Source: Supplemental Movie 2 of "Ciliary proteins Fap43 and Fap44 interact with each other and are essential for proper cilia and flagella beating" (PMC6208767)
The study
The authors delete genes for conserved, putative ciliary WD-repeat proteins in the ciliate Tetrahymena thermophila, and compare mutant and wild-type cells for swimming, growth, feeding and cilia beating.

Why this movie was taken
It is one of a set of low-magnification video-camera recordings of living, freely swimming cells, with wild type in the companion Movie 1. Here the cells should be FAP43-KO, a germline knockout in which part of the FAP43 coding region is replaced by a drug-resistance cassette. Single grayscale panel, bright objects on a dark background, no fluorescent marker, no labels, clock or scale bar; black borders at the sides. 120 frames. Swimming paths in the paper were recorded for 3.2 s, but the timing and scale of this file are not stated. The paper does not identify the larger or blurred bright shapes.

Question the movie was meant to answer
How do cells of this genotype swim, in speed and path?

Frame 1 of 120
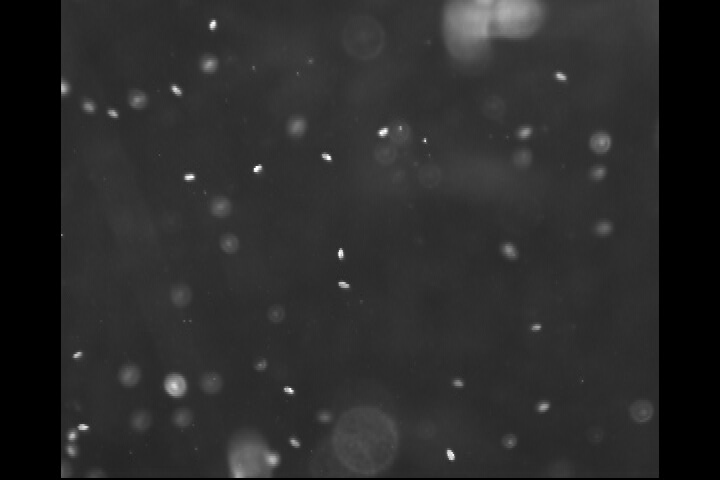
Each small, elongated bright body is probably one Tetrahymena, a single cell about 50 µm long that scatters light against the dark background. Rows of cilia run along its length, and in each cilium dynein motors slide the microtubule doublets past one another to make the bend. A fast power stroke and a slower recovery stroke, coordinated along the rows as metachronal waves, normally drive the cell forward while it rotates on its long axis, tracing a helical path (PMC8531007).

In other work, Fap43 and its partner Fap44 help form the tether that holds the motor heads of the two-headed inner-arm dynein I1/f to the doublet. Losing Fap43 should therefore disturb how bending is controlled rather than remove the motors outright. If these are FAP43-KO cells, as is likely, the recording asks how far that defect slows swimming or alters the path.

At this moment the cells are dispersed through the fluid, with their long axes pointing in many directions, so the population shows no common heading. The fainter discs could be cells above or below the focal plane, but some may be settled cells or debris. The largest pale bodies remain unidentified. One frame cannot reveal speed, path or ciliary beating.

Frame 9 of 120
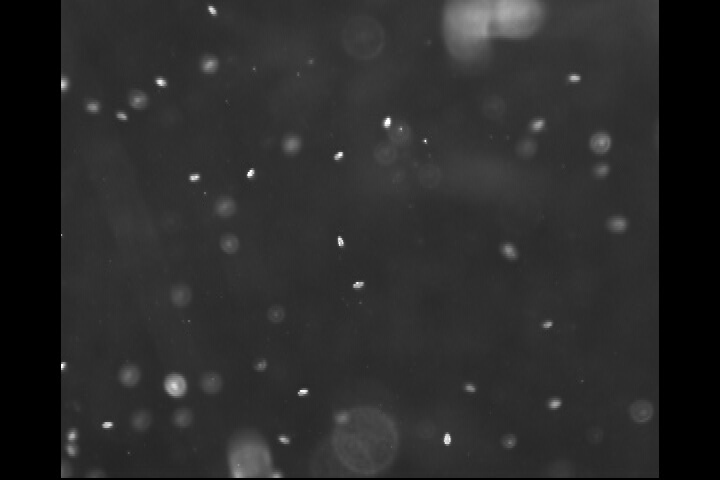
The cells are propelling themselves, so their cilia still generate net thrust. Neighbours advance in different directions while small specks stay in place, which rules out bulk flow strong enough to carry them. Many of the sharp swimmers cover one to one and a half body lengths over these eight frames, but some move only about half a length and one near the lower left about two. That spread may reflect real variation or movement in depth, which flattens the apparent path. Some faint discs move too and are probably out-of-focus swimmers, whereas many are stationary.

Two rightward swimmers near the centre swing their long axes from one side of their heading to the other while progressing almost straight. This fits part of a helical turn seen side-on, though a gentle steering change would look similar. No swimmer clearly stops or backs up.

If these are FAP43-KO cells, the inner-arm defect leaves forward motility intact. Slowing cannot be judged without timing or wild type.

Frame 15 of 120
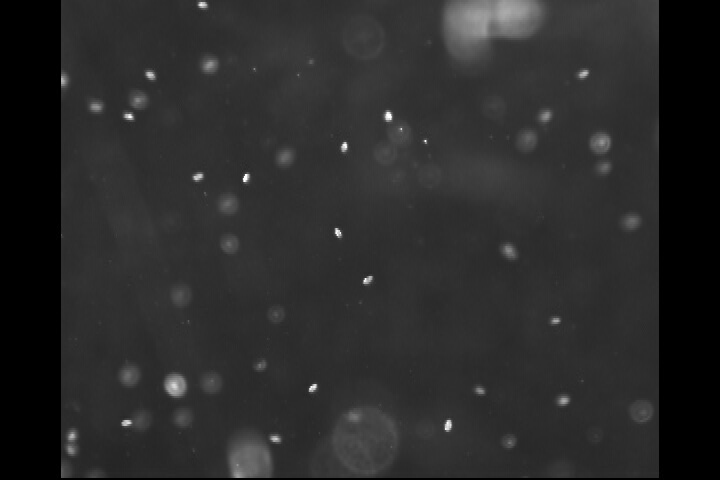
The cells keep swimming forward, and their differences in pace persist. Most sharp swimmers advance about one body length in these six frames, while the fast cell near the lower left again covers nearly two. A slower cell left of centre moves only about a third of its length, yet stays sharp with its long axis visible, so movement in depth alone is unlikely to explain its small advance. Cell-to-cell differences in ciliary thrust are probable, but their cause is not visible.

The swimmers also reorient gradually as they advance. One just above centre turns its long axis from oblique to nearly upright, and its path bends the same way. Another below it tilts while its path stays nearly straight, as expected if part of a helical turn is seen side-on. The first could be helical motion or true steering; asymmetric beating around the body could produce either. No clear stop or reversal occurs, and no FAP43-specific defect can be assigned.

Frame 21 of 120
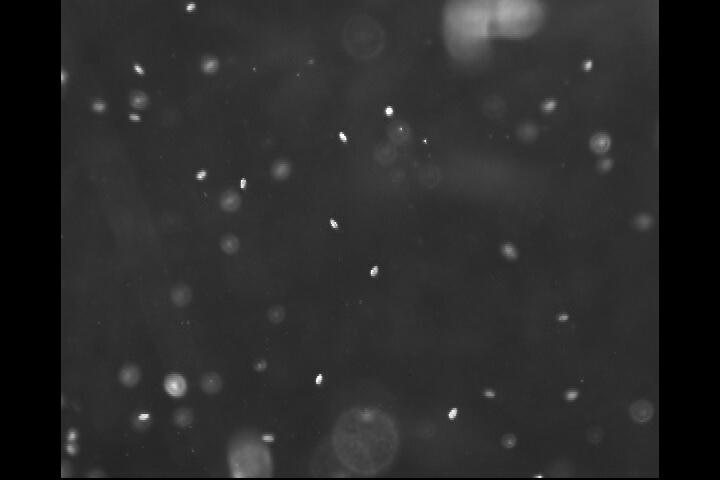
The cells keep converting their ciliary beat into forward swimming, and most sharp ones again advance about one body length. The fast lower-left cell covers closer to two, while the slow cell left of centre gains only about a third, so each holds its own pace over successive intervals. That favours lasting differences in thrust over a passing fluctuation.

Body axes keep swinging, and the paths bend with them. Two cells near the centre turn steeper counterclockwise, and the topmost swimmer has already turned counterclockwise through more than a quarter circle, from upward to leftward and beyond. A lower swimmer beside the large pale disc instead tilts clockwise from upright to oblique, and its course leans over by about the same amount. Each could be a segment of a wide helix or the start of a circle; no cell has yet completed a recognisable turn.

One cell above centre shortens to an almost round profile and advances only about half a length, probably because it is pitching into depth. A blurred disc on the right fades as it moves, also suggesting depth movement. Apparent speeds are therefore minimum estimates. No clear reversal occurs, and nothing here identifies a FAP43-specific defect.

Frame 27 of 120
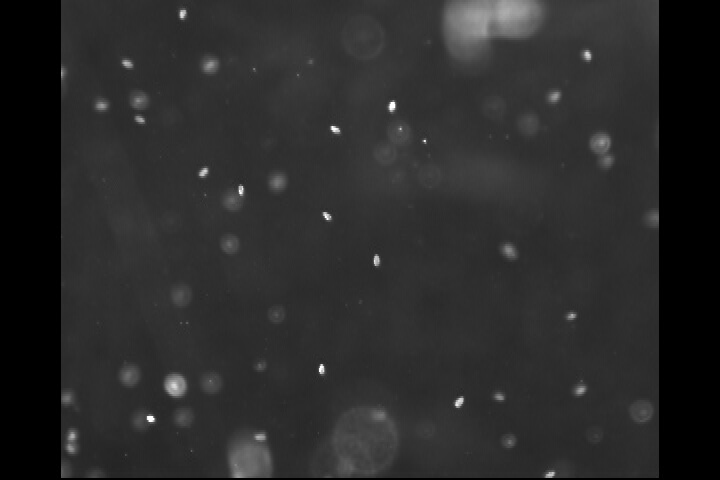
The fast lower-left cell loses its forward progress. It continues rightward at its earlier pace for the first two or three frames, then stays almost in place while its profile shortens and rounds. It probably pitched steeply toward or away from the viewer, but it remains sharp, so a real pause or the start of a calcium-triggered avoiding reaction is also possible. No clear backward run follows. The earlier view that its pace is lasting now needs qualifying, although the slow cell left of centre still gains only about a third of a length.

The rounded cell above centre lengthens again, supporting a temporary pitch into depth.

Elsewhere, swimmers still cover about one body length. Several near the centre rotate their axes counterclockwise as seen here. Unsynchronised helices should produce turns both ways, so a shared steering bias, perhaps from a nearby surface, is worth considering. It cannot be tied to Fap43 without wild type.

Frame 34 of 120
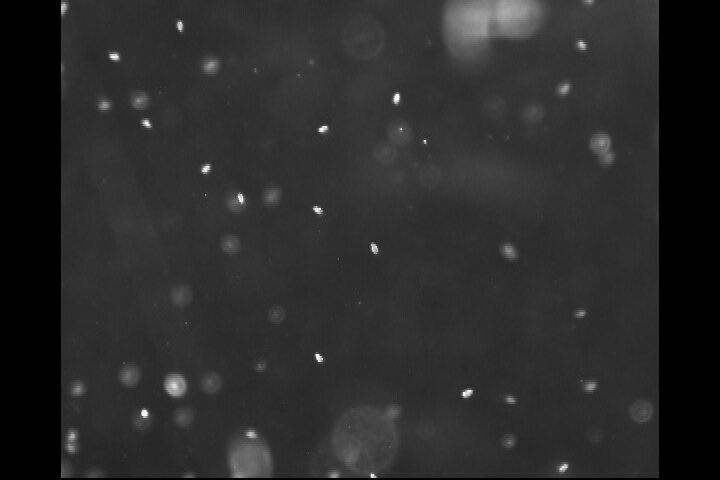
The fast lower-left cell now reverses its direction of travel. After hovering with a rounded profile, it creeps left and slightly upward, covering less than a body length, where earlier it ran rightward. The hover was therefore a change of swimming state or a turn, not just a brief pitch. A calcium-triggered ciliary reversal could back it up this way, but it could equally have pitched over and resumed forward swimming on a new heading. With the long axis foreshortened, the leading end is unclear.

The others keep swimming forward at about one body length, while the slow cell left of centre still gains only about a third. Sharp cells near the centre, above it and along the top edge continue turning counterclockwise, while the one nearing the lower right is the only strongly curving swimmer that turns clockwise. That lopsided count strengthens a shared steering bias over helices out of phase, which should turn both ways equally often. A slower swimmer at the upper left, on a gently wavy course, does swing its axis back and forth as a helix would. Steady thrust with only one cell reversing gives no Fap43-specific signature by itself.

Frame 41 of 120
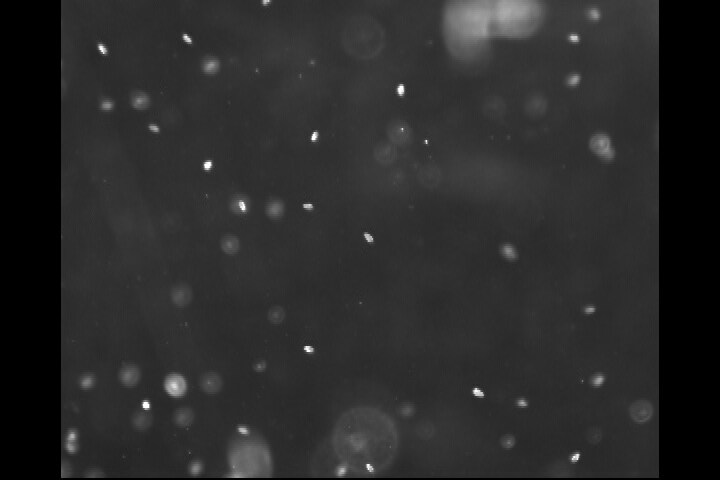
The cells keep their cilia driving them forward, most sharp ones again advancing about one body length. An out-of-focus cell left of centre covers a similar distance, so active swimming extends outside the focal plane.

Steering continues along curved paths. At least four cells around the centre turn counterclockwise, including one above centre whose path curves from leftward to downward. The rightward swimmer at lower right instead turns clockwise, its axis going from an upward to a downward tilt and its course bending over with it, continuing the turn it has made since it first headed upward. A tight helix should swing such axes back within an interval or two, whereas a biased beat around the body would keep the paths curving, as both groups do here.

The slow cell gains only about a third of a length and now rounds up, so pitching probably hides some of its motion here. The formerly fast lower-left cell creeps upward without regaining its pace. A sustained backward run therefore looks less likely, though reorientation after a brief ciliary reversal remains possible. Neither behaviour identifies a FAP43-specific defect.

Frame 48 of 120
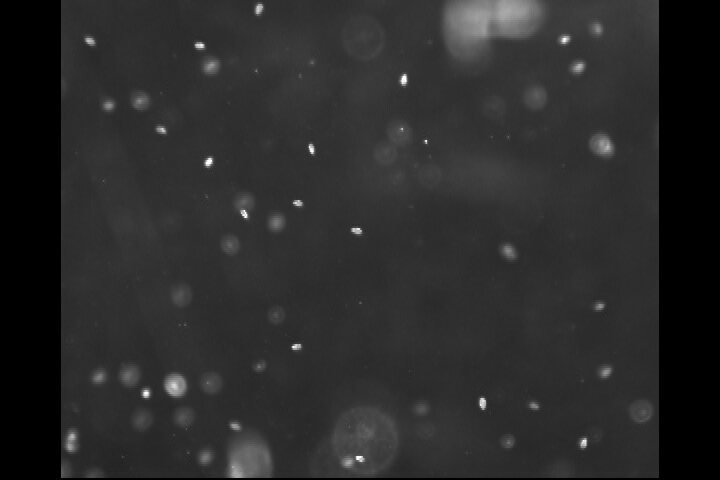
Most sharp swimmers steer the same way while keeping forward thrust. At least six turn counterclockwise as they advance about one body length. The one above centre curves from left-downward to nearly straight down, and the central cell's path flattens from up-left toward leftward as its axis turns. Paths bending with the bodies mean true reorientation, at least over this stretch. Out-of-phase helices should give a mix, so the shared bias looks stronger still. Drag from a nearby surface on cells rotating with the same handedness, or uneven ciliary thrust around the body, could cause it; neither is visible, and a Fap43 link needs wild type.

The lower-right swimmer is the clear exception, still swinging clockwise until it heads nearly straight down.

The formerly fast lower-left cell now travels steadily upward at about one body length, still rounded, favouring a completed reorientation. The slow cell's long axis reappears, yet it remains slow, supporting weak thrust.

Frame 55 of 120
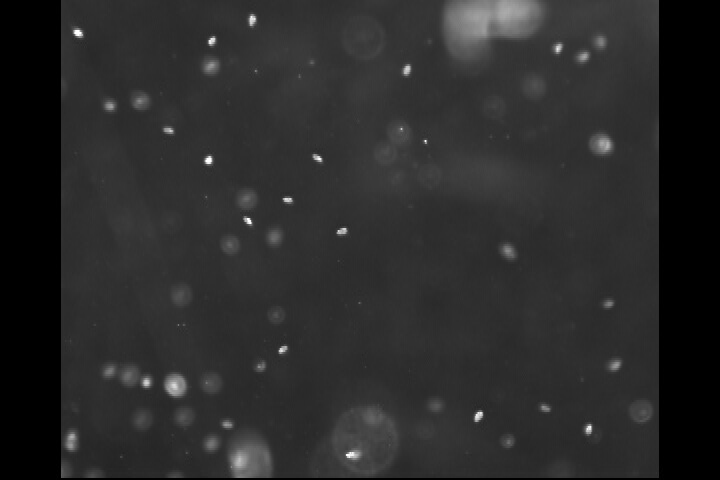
The cells keep up their ciliary thrust, most sharp swimmers advancing one to one and a half body lengths, and many are still bending their paths the same way. The central cell's course flattens past leftward as its axis tips over, and the swimmer above centre that had come round to nearly straight down now runs down and rightward. Neither has swung back over several intervals. A short-period helix would have reversed the swing by now, so a lasting difference in thrust around the body, or surface drag, is more likely, though a slow, wide helix remains possible.

The lower-right swimmer continues clockwise past straight down, so opposite turns also persist. Cells spinning with one handedness near opposite surfaces might circle oppositely, but depth is unknown.

The formerly fast cell keeps swimming upward, still rounded, at about a body length, confirming its new heading. The slow cell rounds up again and barely advances, so pitching again hides some motion. Without wild type, none of this is attributable to Fap43.

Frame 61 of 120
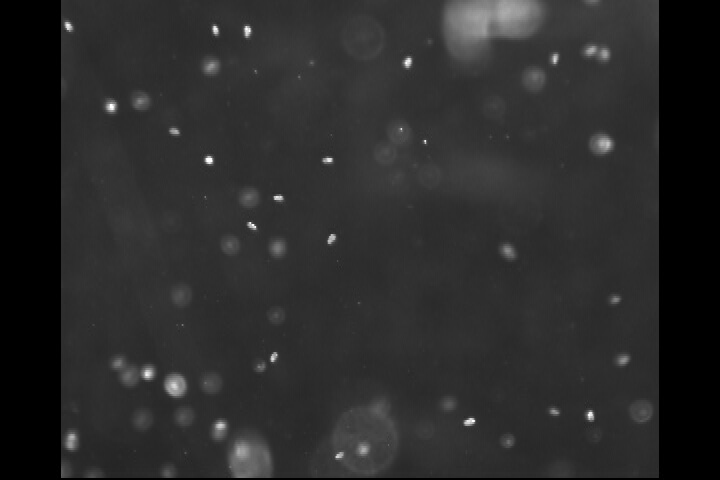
Two counterclockwise swimmers now come full circle as their cilia push them on. The cell above centre swings back through down-right to the rightward heading it had at the start, and the topmost cell returns to its opening upward course, each after about 55 frames and on a loop roughly four body lengths across. Body axis and path have turned together all the way round, so these are real circles or wide helices viewed nearly end-on, not tight helices seen from the side.

The central cell keeps steering the same way more slowly. Its long axis tips from nearly flat to steep, and its course, once up and leftward, now points down and left. The lower-right cell continues the opposite turn, from downward toward leftward. Lasting thrust asymmetry or surface drag could drive all of these.

Two cells that overlapped near the large pale disc separate: one stays sharp and runs left, the other blurs and drifts the opposite way. Neither visibly recoils, so they probably passed at different depths.

The formerly fast cell still climbs at about a body length while its profile blurs, supporting a pitched heading through depth. The slow cell stays compact and almost stationary. Thrust persists in most cells.

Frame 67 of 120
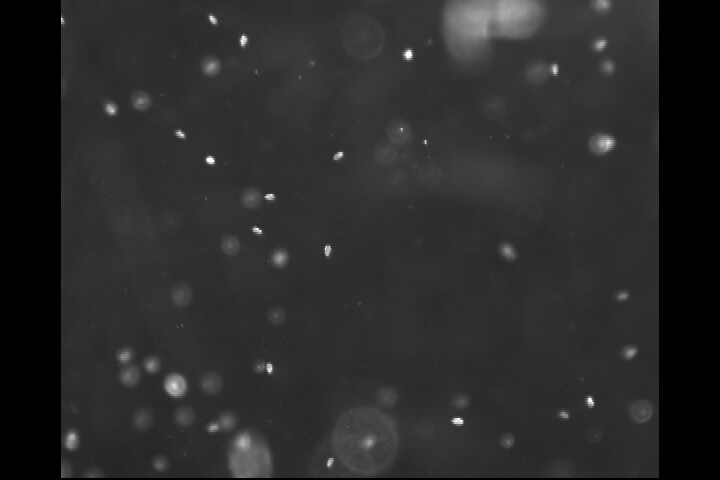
The cells keep their ciliary thrust, most sharp ones again advancing about one body length, and the central cell's turn goes further. Its axis rises to nearly upright and it now heads almost straight down, so its course has rotated roughly 100° from the up-left run at frame 48 without swinging back. That strengthens the case for an arc driven by uneven thrust around the body or by surface drag, although a wide helix is not excluded. The swimmer above centre that had come round to rightward now tilts upward, starting a second counterclockwise loop, while the lower-right cell passes to leftward, keeping its clockwise turn.

Depth movement also shows. The formerly fast cell keeps climbing and blurs, whereas a faint disc left of centre moves downward and sharpens toward focus. In the lower left, one bright profile resolves into two moving bodies, one sharper than the other, probably overlapping swimmers at different depths. The slow cell elongates slightly but barely moves, consistent with weak thrust. No Fap43-specific effect can be isolated.

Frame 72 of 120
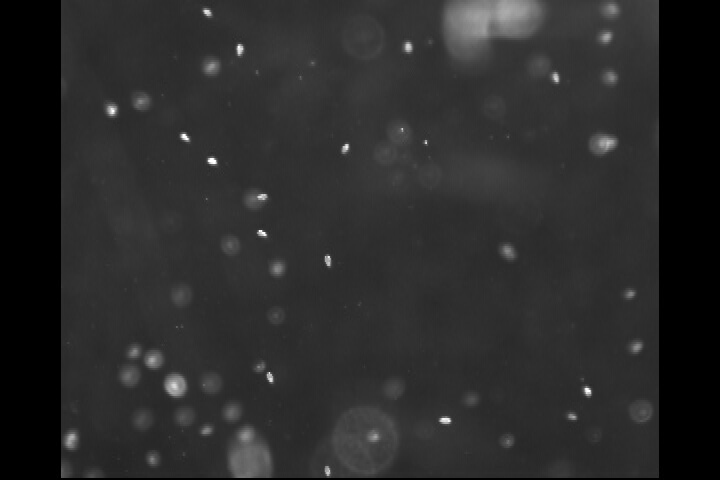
The cells keep generating forward thrust, but the turning eases in two of the followed swimmers. The central cell runs almost straight down for about a body length with only a slight further tilt of its axis, and the lower-right cell travels nearly level leftward for somewhat more than a length. A fixed thrust asymmetry acting in one plane should hold the curvature constant. This easing therefore leaves more room for a wide helix, in which rolling about the long axis carries the asymmetry around, though five frames are too few to decide.

Other cells still turn counterclockwise: one above the centre steepens toward upright as it climbs rightward, and the downward swimmer at lower left swings its axis toward the right.

The two overlapping lower-left bodies now part in different directions, confirming separate swimmers. The slow cell gains about a quarter of a length although its elongated profile is visible, again favouring weak thrust over pitching. Fap43's contribution remains unresolved.

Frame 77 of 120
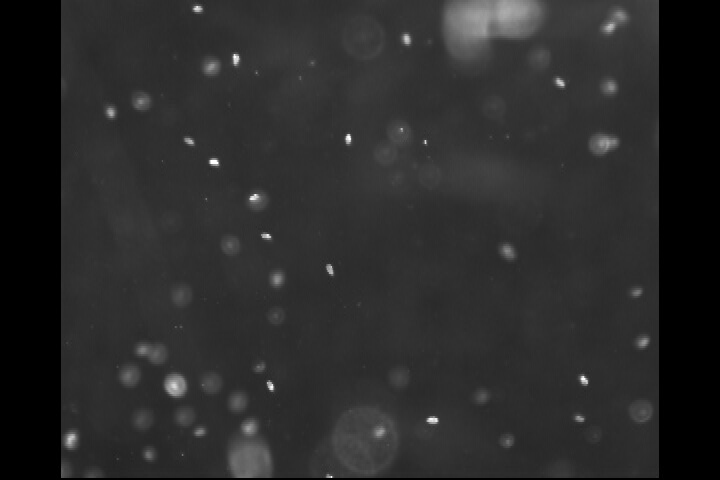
The cells keep driving themselves forward, and their steering now diverges. The central cell's course moves slightly right of straight down as its axis tips the same way, so its counterclockwise turn continues slowly rather than swinging back. The clockwise turner in the lower right instead runs level leftward for about a body length, its axis flat. Its turn has paused, which a constant thrust asymmetry acting in one plane does not explain. Rolling on a wide helix or an active change in beating could, though neither is visible.

Counterclockwise turning remains common: the swimmer above centre comes upright as it climbs, and one at the top flattens as it heads left. The slow cell stays elongated yet gains only about a fifth of a length, again favouring weak thrust. A sharp swimmer left of centre crosses a faint disc without deflecting, probably at another depth. Forward motility is clear; any FAP43-specific change still needs wild type.

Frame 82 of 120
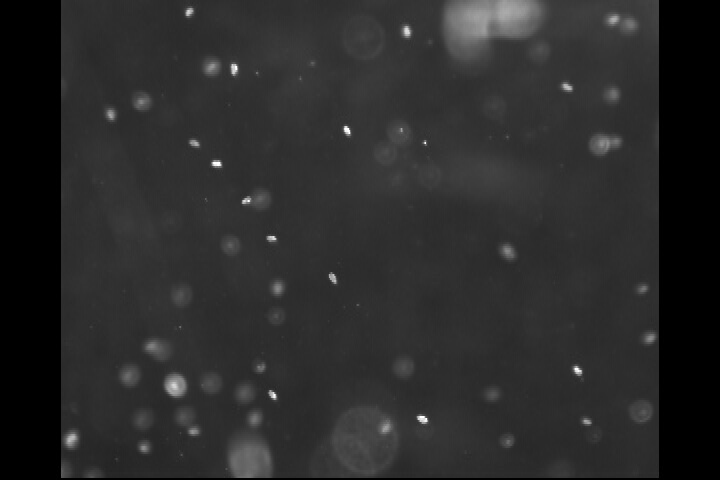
The cells keep their forward thrust, most sharp ones covering somewhat under one body length, and the lower-right swimmer starts to swing clockwise again. Its axis, flat at frame 77, tilts up and leftward while its path stays almost level. A pause followed by a renewed swing the same way suits rolling that carries uneven thrust in and out of the viewing plane, or intermittent steering, better than constant curvature in one plane.

Counterclockwise turning still predominates. The central cell tilts further right of straight down, the swimmer above centre passes upright and now leans left as it climbs, and the topmost one bends from leftward toward down-left. Such a common bias suggests a shared cause, perhaps one body handedness or surface drag.

The slow cell again gains only about a quarter of a length while its long axis is visible. Several blurred cells advance as far as sharp ones, so active swimming continues at other depths. No FAP43 effect is separable.

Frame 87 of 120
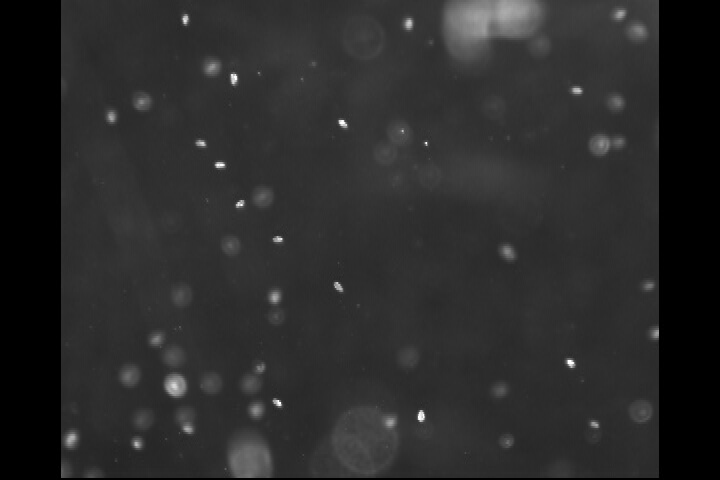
One swimmer now changes its heading almost on the spot. The clockwise turner beside the large pale disc swings its axis from a shallow up-left tilt to nearly upright, yet advances only about a third of a body length while staying sharp. Sharp turning with little progress fits a transient change in ciliary beating, perhaps part of an avoiding reaction. No backing up is visible, however, and in T. thermophila that reaction is recognised by backward swimming (PMC5832702). Swinging through a wide helix partly in depth could look similar.

Other cells keep thrust and turn the opposite way: the central one moves about a body length along a course veering further right of straight down, and the topmost one now heads mostly downward. Two overlapping blurred bodies at lower left separate in different directions, showing independent swimmers.

The slow cell gains about a third of a length. Settled discs and specks creep by only a few hundredths of the swimmers' pace, so flow does not account for any of these paths. Fap43's contribution remains unresolved.

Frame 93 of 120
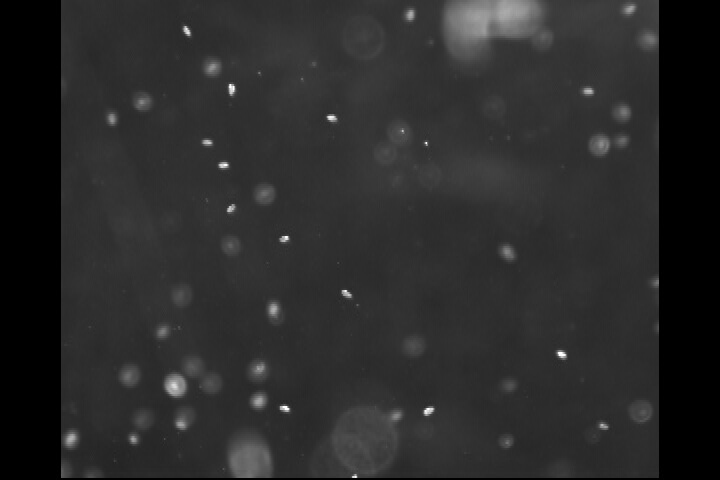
The cell beside the large pale disc recovers its forward progress after turning almost on the spot. Its axis swings smoothly past upright to an up-right tilt, and it advances most of a body length along that new heading without backing up. That weakens the avoiding-reaction idea from frame 87. Since running rightward around frame 41, this cell has turned clockwise through down, left and up, nearly a full circle. A helix seen strictly side-on would not loop like this, so circular swimming, or a wide helix viewed partly end-on, fits better.

Most sharp swimmers still turn counterclockwise. The central cell now heads down-right, about half a circle from its frame-48 course, and the one above centre, which earlier climbed rightward, now runs almost level leftward. Sustained uneven thrust or surface drag is probable, with opposite surfaces possibly explaining the two directions, though depth is unknown.

The slow cell again gains about a third of a length. Wild type is still needed to judge any Fap43 role.

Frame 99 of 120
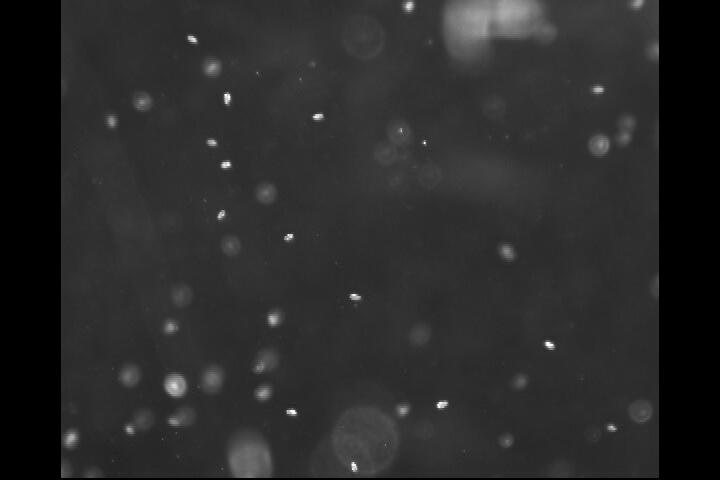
The cells maintain their forward thrust, and the two best-followed swimmers keep turning in opposite senses. The cell beside the large pale disc swims over a body length rightward and slightly up while its axis flattens clockwise. It has now nearly completed a circle since about frame 41, supporting circular swimming or a wide helix seen partly end-on. The central cell flattens the other way and runs mainly rightward, about half a circle in fifty frames. That slower turning suggests cell-to-cell differences in thrust asymmetry or surface drag, though depth tilt also affects it. Above centre, the leftward swimmer begins tipping down, again counterclockwise.

Slow swimming left of centre is not confined to one cell: two other sharp swimmers there advance only about half a length, and the slowest about a fifth. Low thrust is probable, but neither its cause nor a link to Fap43 is visible. At lower left, an overlapping pair separates in opposite directions while two faint bodies merge in projection, consistent with swimmers passing at different depths.

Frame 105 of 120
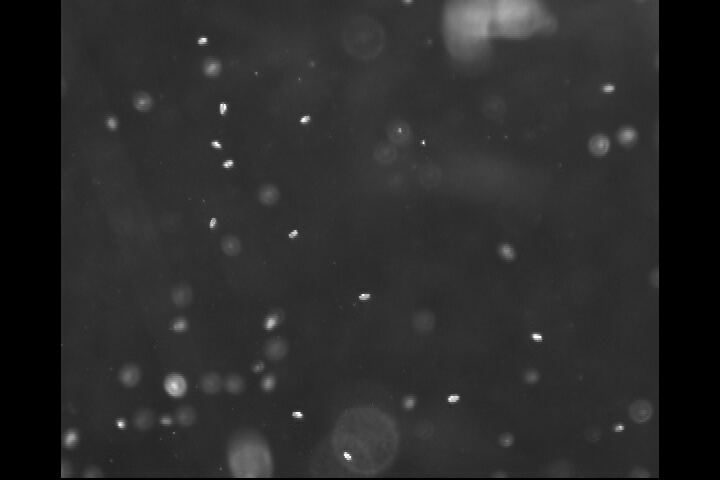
The cells keep up their thrust, and the counterclockwise bias now shows across fast and slow swimmers alike. The central cell completes a full loop: its axis passes through level and starts to tip upward as it runs rightward for most of a body length, the same heading it had in the opening frames. It took about a hundred frames, against roughly 55 for the first loop of the swimmer above centre, so cells differ in how tightly they turn. That swimmer now bends further down-left on its second loop, and the one crossing the large pale disc swings from upright toward left. Some slow cells left of centre also rotate counterclockwise while advancing about half a length or less. Their turning has not fallen with forward progress, perhaps because uneven ciliary thrust bends their paths more tightly, though swimming through depth would also shorten the visible advance.

The clockwise swimmer beside the disc instead holds an up-right course for about a length, so its turn eases before closing the circle, leaving a wide helix possible.

The two faint lower-left bodies that merged now separate, one moving right with no visible recoil, supporting passage at different depths. Fap43's role remains unresolved.

